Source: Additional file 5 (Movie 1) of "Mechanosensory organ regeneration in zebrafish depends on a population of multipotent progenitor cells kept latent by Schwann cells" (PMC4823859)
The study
The authors use a local electric pulse (electroablation) to destroy a single neuromast, a small sensory organ of the posterior lateral line, in living zebrafish larvae, and follow the remaining lateral line cells. Neuromasts are normally linked by a thin row of interneuromastic cells (INCs).

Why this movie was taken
It follows the injury zone after the third trunk neuromast (L3) was ablated at 3 days post fertilization, in a tg(cxcr4b:mCherry; et20:GFP) larva. Red (membrane-tagged mCherry) marks lateral line cells; green (GFP) marks INCs and the mantle cells of neuromasts. INCs carry both colours; red without green is also seen in muscle. Single panel; larva anaesthetised and kept at 28 °C; confocal maximum projections of about 20 sections, 25x water objective, one image every 25 min. The printed clock runs from 09:00 to 20:40, apparently hours:minutes post injury (the caption says 9 to 19 h). No scale bar; head-tail direction not stated.

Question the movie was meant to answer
Which labelled cells, if any, enter the injury zone after the neuromast is removed, and how do they and the surrounding tissue behave over these hours?

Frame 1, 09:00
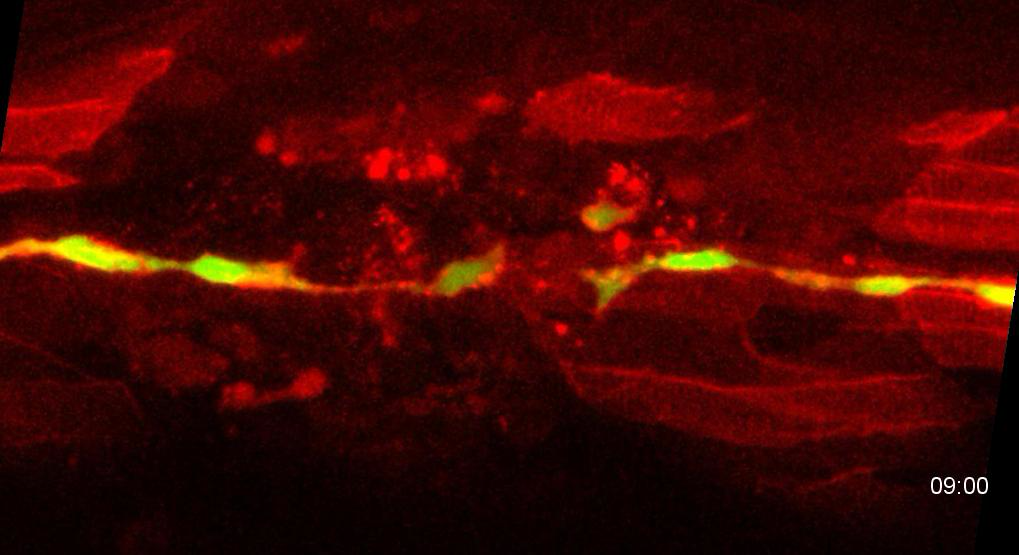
The posterior lateral line is a chain of sensory organs: each neuromast has central hair cells that detect water movement, support cells around them, and an outer ring of mantle cells, and neighbouring neuromasts are joined by a thin string of INCs. In other work, INCs are held quiet by the underlying nerve and its Schwann cells, yet can proliferate and build new neuromasts when that inhibition is lost. Removing L3 therefore asks whether these cells can sense the loss, cross the wound and supply cells for a replacement.

At 9 h the organ is gone and the string is broken. No rosette of mantle cells remains; two INC strands, carrying both markers, face each other across a short gap. One front cell is plump, points into the gap and trails a long, thin process back to its strand, as if it had moved ahead of its followers. The opposite front cell is forked, suggesting active protrusions, though one frame cannot show movement. A separate double-positive cell lies off the line among mCherry-only fragments, perhaps a surviving mantle cell or a displaced INC. The fragments, and the sparse muscle fibres here compared with the flanks, suggest that the pulse also damaged muscle.

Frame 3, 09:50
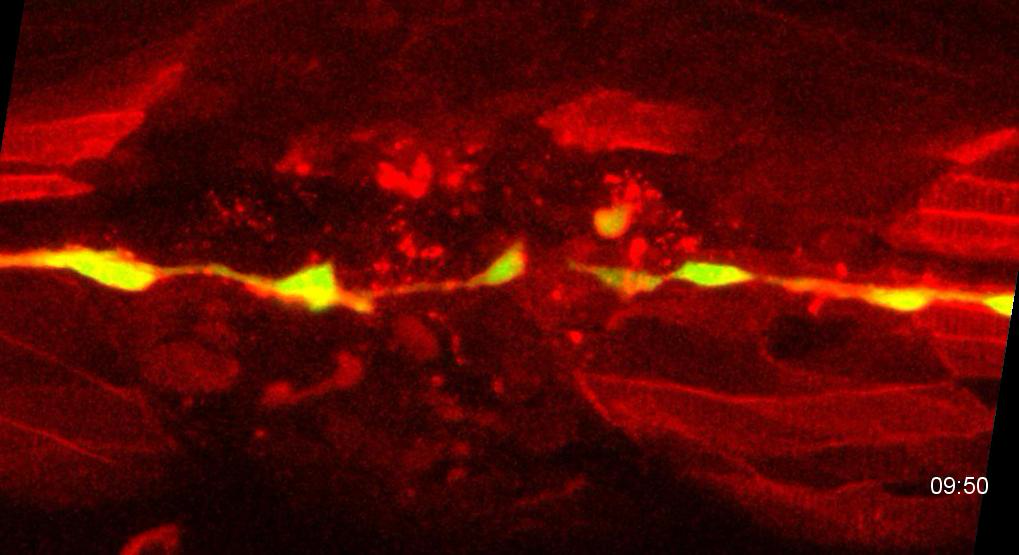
The INC strand behind the plump leader is migrating into the wound, and its second cell is moving fastest. Measured against the muscle fibres, which drift slightly with the larva, this follower advanced most of a cell-body length in 50 minutes, about two-thirds of it in the first 25. The leader gained about half as much, so the distance between them shrank. The cell behind the follower barely moved, and the link between those two stretched into a thin bridge without breaking. Uneven advance with persistent tethers suggests that each INC crawls by its own protrusions while staying attached to its neighbours, rather than the strand being pushed from behind.

The opposite strand's cell bodies stayed nearly in place, but its front cell replaced its fork with a fine process pointing into the gap, probably exploring. The leader's advance and this extension narrowed the gap, though it remains open. The off-line double-positive cell became rounder without joining either strand, which leaves its identity and health unclear. Fragments persist around it, so debris clearance is incomplete.

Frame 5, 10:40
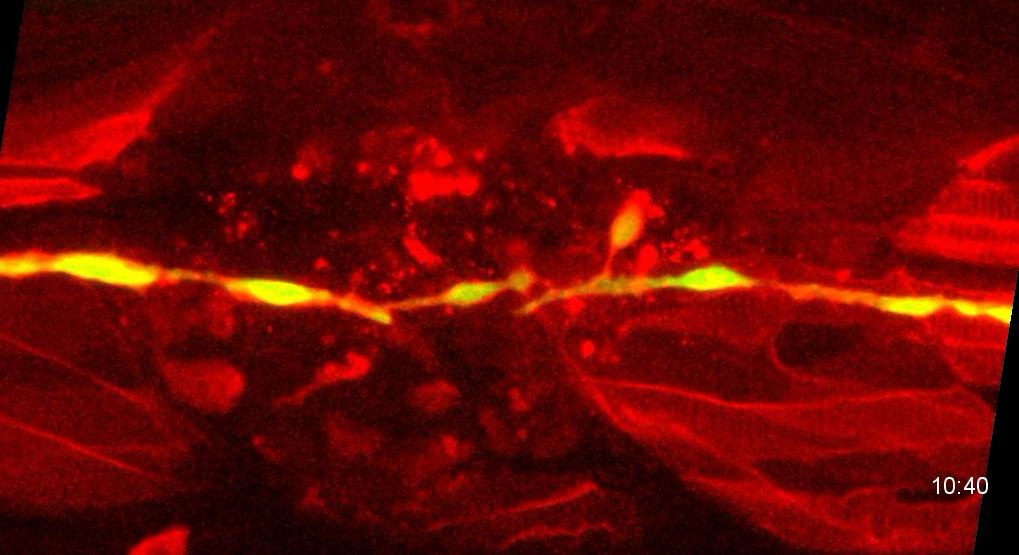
The two INC strands are closing the gap with their protrusions rather than their cell bodies. The opposite front cell stretched its process, mostly in the last 25 minutes, until it lies just beside the leader's tip. They now overlap along the line but remain slightly offset, so a stable junction is not shown.

Meanwhile the leader and follower bodies slipped backward, and the bridge behind the follower shortened. Their forward tips held or extended as the follower changed from angular to spindle-shaped. Probably the fronts stay anchored while tension in the tether draws the bodies back. The earlier advance was therefore not sustained.

The off-line double-positive cell has elongated and now has a thin process reaching the opposite front cell, at least in projection. This favours a living lateral line cell trying to reconnect, though not whether it is mantle cell or INC. Nearby mCherry-only bodies shift and change shape; some may be phagocytes carrying debris, but no marker identifies them.

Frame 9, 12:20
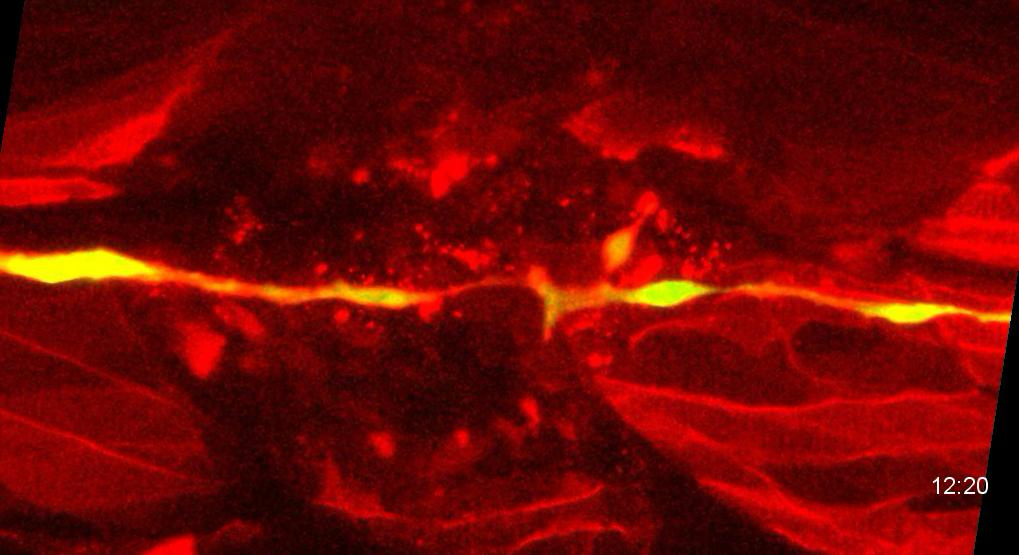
The two INC strands now appear to be joined, and the link holds while cell bodies on one side retreat. The follower moved back until it abutted the cell behind it, where their borders can no longer be separated, and the leader withdrew by more than a cell-body length, mostly before 11:55. Its forward tip stayed beside the opposite front cell, drawn into a fine, mostly mCherry-labelled thread. A thread that survives this stretching favours adhesion over the chance overlap left open earlier, although projection cannot prove a junction.

The opposite front cell advanced toward the wound more slowly, thinning its link to the cell behind, and a broad, two-armed front stood at its tip by 12:20. The arm that meets the thread may be the leader's own tip, which had stayed there since the contact. Pulling through the thread could contribute to the advance, but the spread front suggests active crawling.

The off-line double-positive cell has moved closer to the line; its thin process is harder to see, so integration is unproven. Many mCherry-only bodies below the line have disappeared or shifted, consistent with debris clearance. No INC division is evident.

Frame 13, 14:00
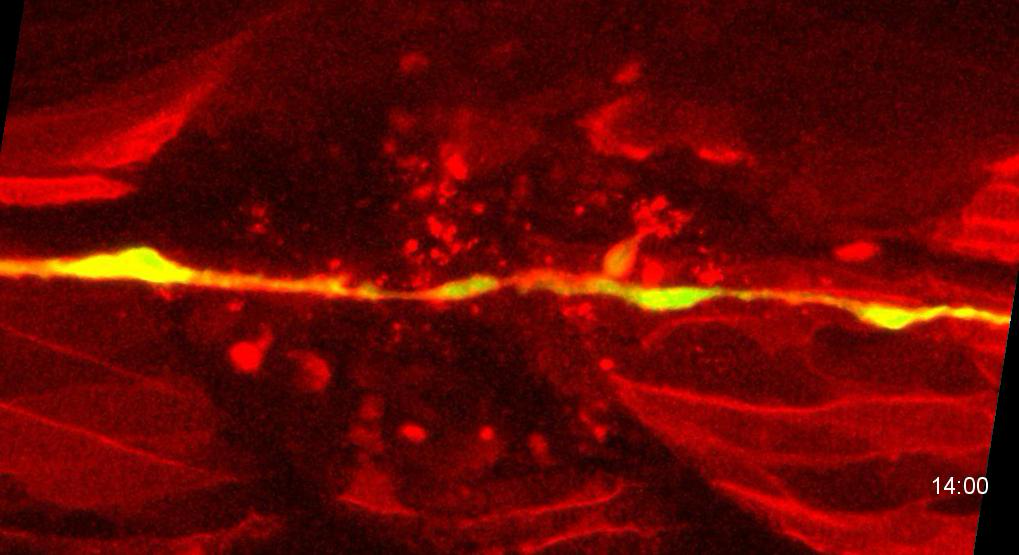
The reconnected INC string is being reinforced: the leader has reversed its retreat and is moving back toward the junction. It rounded up slightly at first, then advanced about one cell-body length relative to the muscle, mostly between 12:45 and 13:35. The fine thread ahead of it became a thicker, double-positive band, while its connection to the cells behind thinned, suggesting active crawling along a stable contact. The opposite front cell lost its two-armed tip by 12:45, but its body barely moved. Branch loss after contact suggests exploration has given way to alignment along the string.

The off-line double-positive cell now appears to touch the string at its base, making incorporation more plausible, though projection overlap remains possible.

The mCherry-only bodies below the line repeatedly change shape and position, one pressing against the string before rounding away. This favours motile cells, possibly phagocytes, among the debris; the earlier disappearances may therefore partly reflect movement, not clearance. No INC division or new rosette is evident, so repair so far relies on rearranging existing cells.

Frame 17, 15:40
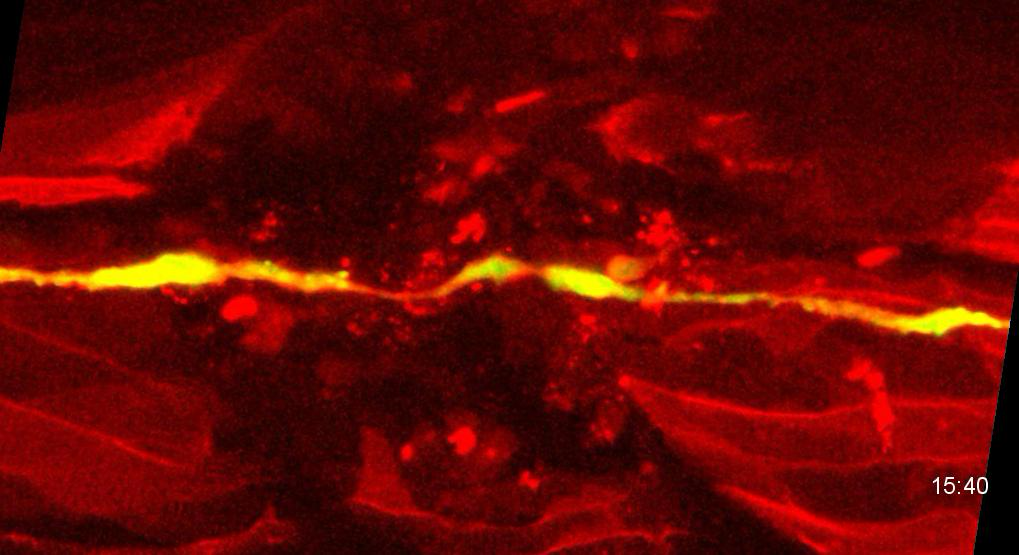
Both INC strands are now concentrating cell bodies at the repair site. The opposite front cell crawled toward the leader by about one body length relative to the muscle, mostly before 14:50, then slowed once close. The leader shifted back and forth with little net progress. The next cell behind the opposite front cell moved away from the wound until about 14:50, so their link stretched to a fine, unbroken bridge; the strand is not advancing as a unit. On the leader's side, a double-positive swelling ahead of the main cell mass brightened, possibly the follower separating from its neighbour.

The off-line double-positive cell rounded up and stayed put while the opposite front cell slid past it, so its contact is not firm and incorporation is less certain.

A ragged mCherry-only cell appeared beside the retreating cell, then was elongated among the muscle by 15:40. Such rapid changes strengthen the case for leukocytes; neutrophils are known to express cxcr4b. No division or rosette is evident.

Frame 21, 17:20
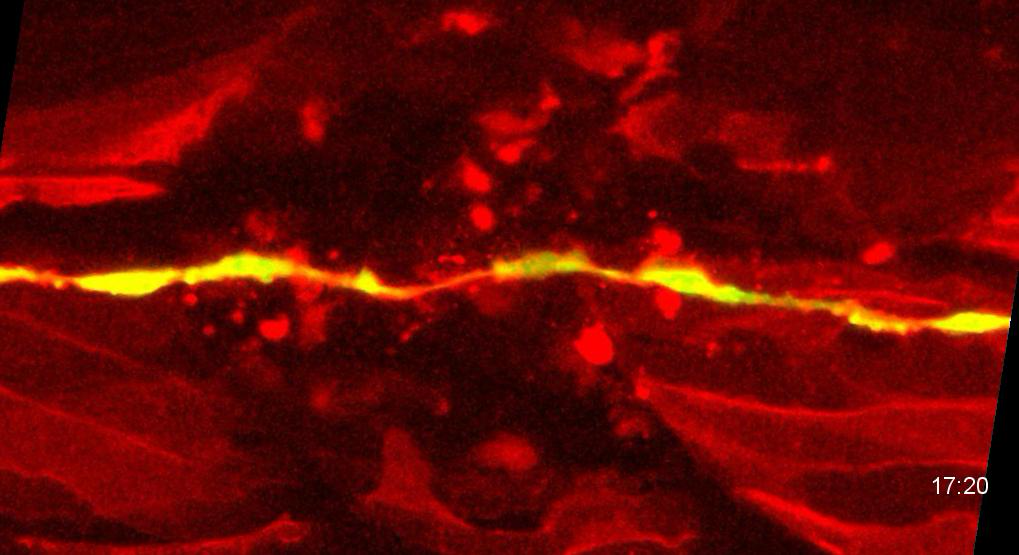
The repaired INC string is shifting and spreading its cells while staying continuous. From 16:05 to 17:20 the opposite front cell backed away by about one body length relative to the muscle. The leader at first followed, by about half a body length, so the two stayed nearly end to end until 16:55; it then began to draw back, and a narrow link separates them by 17:20. The leader's rear thread, slack at 16:05, straightened and held, suggesting tension along adherent cells.

On the leader's side, the fused mass resolved into two bodies that moved apart from 16:30. They were probably the follower and its neighbour, because two cells had merged there earlier, though 25-minute sampling cannot exclude division. The small swelling ahead, which put out a brief side branch at 16:30, therefore need not be the follower, as I suggested earlier.

The off-line double-positive cell was hidden at 16:30, when the opposite front cell slid back across it. A dim GFP-positive shoulder appeared on that cell at 16:55, and a dim body lay along its outer flank by 17:20. This is possibly the off-line cell pressed against the string, though a protrusion of the front cell could look similar. Fine mCherry debris is sparser, while a bright cell appeared near the string, spindle-shaped and then rounded, consistent with a phagocyte. There is still no rosette.

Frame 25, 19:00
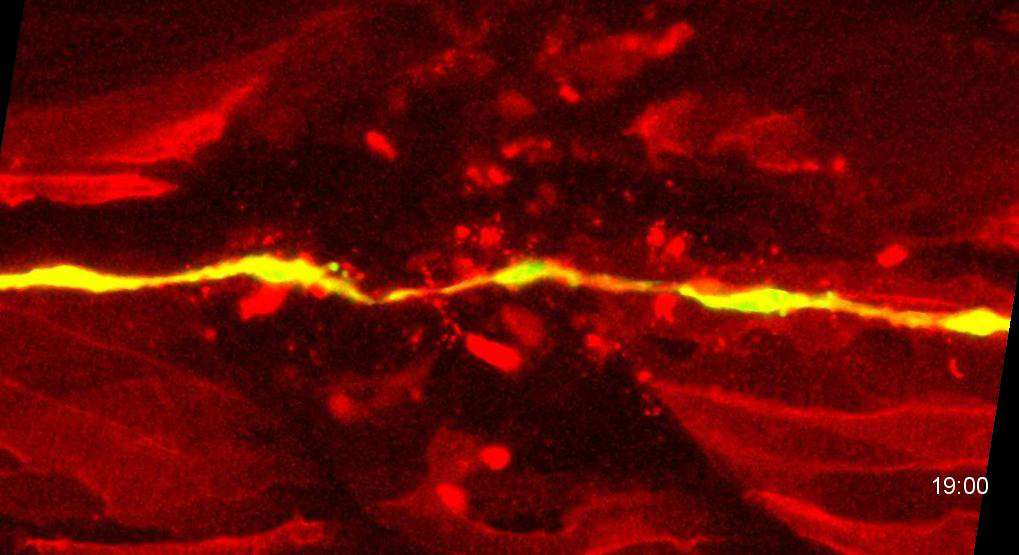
The repaired INC string largely holds while its cells pull apart. The opposite front cell moved away from the leader by roughly half a body length relative to the muscle, mostly before 18:10; the leader drew back slightly by 17:45 and then held position, so their link lengthened and thinned. The rearmost cell on the leader's side also moved away from the wound later, while the follower stayed. Cells moving independently but remaining tethered fits spacing along a line, though I cannot tell crawling from tension.

A dim double-positive body now stands on the string where this link meets the opposite front cell. It was triangular from 17:45, pointing toward the debris as the off-line cell's process once did, and flattened along the string by 19:00. Its faint GFP resembles the off-line cell's, so that cell has probably joined the string alive, although it was out of view for a time.

The leader's rear thread lost its GFP and much of its mCherry at 18:10 and 18:35, then was double-positive again by 19:00, probably because the leader and follower extended processes along it; a brief break cannot be excluded. The small swelling flattened and can no longer be distinguished; GFP-bright droplets beside the follower's wedge-shaped front may be its fragments.

mCherry-only cells travel through the wound, one elongating toward its centre, consistent with leukocytes. Puncta near the string are more numerous at 19:00 than at 17:20, so debris clearance is incomplete. No rosette or clear INC division is evident.

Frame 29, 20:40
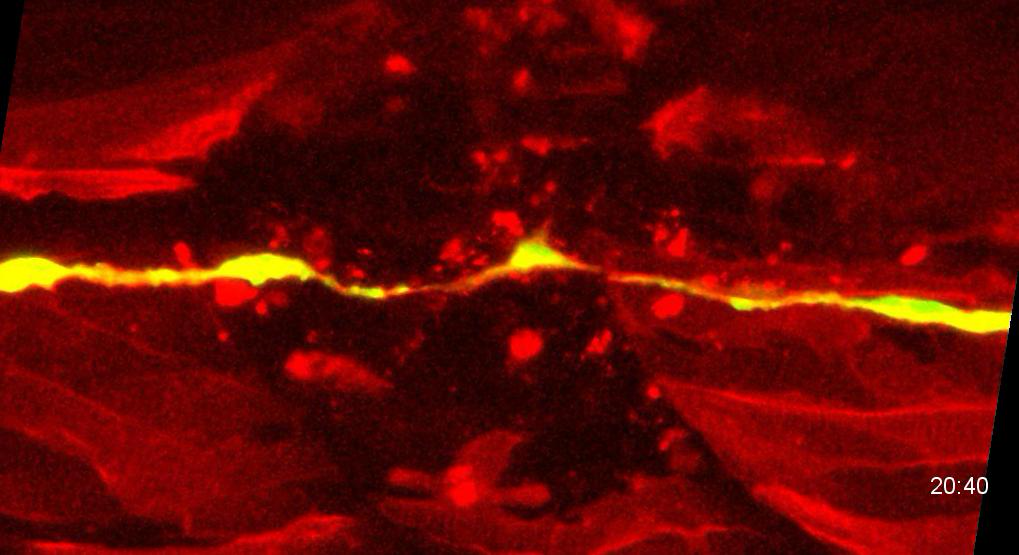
The repaired INC string ends the movie increasingly stretched and, at one point, barely traceable. The opposite front cell moved more than one body length away from the leader relative to the muscle, mostly between 19:00 and 20:15, until it abutted the cell behind it. The leader stayed in place, spread a broad process at 19:50, withdrew it and became triangular, with a short side spike, perhaps exploratory. The link between them became a long, thin strand. Just beyond the leader at 20:40 its GFP fades out and only faint mCherry remains, so I cannot tell whether the link is still intact there.

The dim double-positive body stayed on this strand, beside a small GFP-brighter swelling, after the opposite front cell had left. It is therefore probably a separate cell rather than that cell's protrusion. It shifted the same way by about half a body length and stretched along the string, as expected if the off-line cell has become part of it.

The follower's GFP-bright front became a small swelling that moved toward the leader as the main body shifted slightly back. It may be a process or a small cell; its emergence weakens my suggestion that the earlier swelling had fragmented into the droplets.

mCherry-only cells still change shape, one putting out a ragged protrusion at 19:25, while others linger, consistent with continuing inflammation. Through 20:40 the INCs have bridged the wound by migration and rearrangement, with no clear division or new rosette; whether they later rebuild L3 lies beyond this movie.

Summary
INCs link the neuromasts of the lateral line into a chain. After L3 was destroyed, the cut INC strands rejoined by extending processes, holding contact and shifting individual cells, with no clear division. At 09:00 the strands faced each other across a gap strewn with mCherry-only fragments. By 09:50 the follower was migrating into the wound. By 10:40 fine processes from the two front cells overlapped, although the leader and follower bodies had slipped back. By 12:20 the strands appeared joined, and the link held as the leader retreated. The leader then returned, and by 14:00 a thicker, double-positive band spanned the site. The front cells gathered there, shifted together toward the opposite side from 16:05 to 16:55, then moved apart. From 17:20 a dim double-positive body lay on the string, probably the once off-line cell, now incorporated. At 20:40 a long, thin bridge remained, so faint beside the leader that its continuity there is uncertain. Persistent links between independently moving cells suggest crawling combined with strong adhesion. mCherry-only cells stayed active in the wound, consistent with inflammation. No neuromast rosette formed.

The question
The movie answers this partly. Double-positive INCs clearly enter the injury zone from both sides: the strands are separate at 09:00, overlap at 10:40 and form one string at 14:00 and 17:20. They advance, retreat and rearrange while mostly staying connected, though the string becomes barely traceable at single points at 18:10–18:35 and at 20:40. mCherry-only cells also move through the zone, but their identity is unproven. The muscle-poor region persists to 20:40, so muscle repair is not evident. The movie cannot exclude a mantle-cell contribution, because one off-line double-positive cell was never identified and probably joined the string. It also ends too early to show whether the INCs rebuild L3; in another larva from this study, a cell cluster in the injury zone gains hair cells between 30 and 42 h. A single larva cannot show how typical this bridging is.

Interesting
First, the INC bodies retreated around the time their tips met (10:40–12:20), yet the thread held. This could be contact repulsion with retained adhesion, or tension in the strand. The retreat is clear, its cause is not. Cutting the thread with a laser, and imaging actin and cadherin every minute, would separate these.

Second, the off-line double-positive cell reached the string, rounded, and was hidden at 16:30. A body with similarly faint GFP then appeared on the string, spread along it and remained to the end. The cell probably survived and joined (moderate confidence), but the hidden interval prevents proof, and it may be a surviving mantle cell or a displaced INC. Photoconverting it before contact would reveal its fate, and a mantle-specific marker its origin.

Third, mCherry-only cells changed shape and lingered near the string for nearly 12 hours, one pressing against it. They are probably leukocytes (moderate confidence): neutrophils express cxcr4b (PMC6684839), and macrophages crawl on INCs after a different neuromast ablation (PMC9285731). They may clear debris or influence the INCs. Neutrophil and macrophage reporters would identify them; depleting each type would test whether bridging or its stability changes.

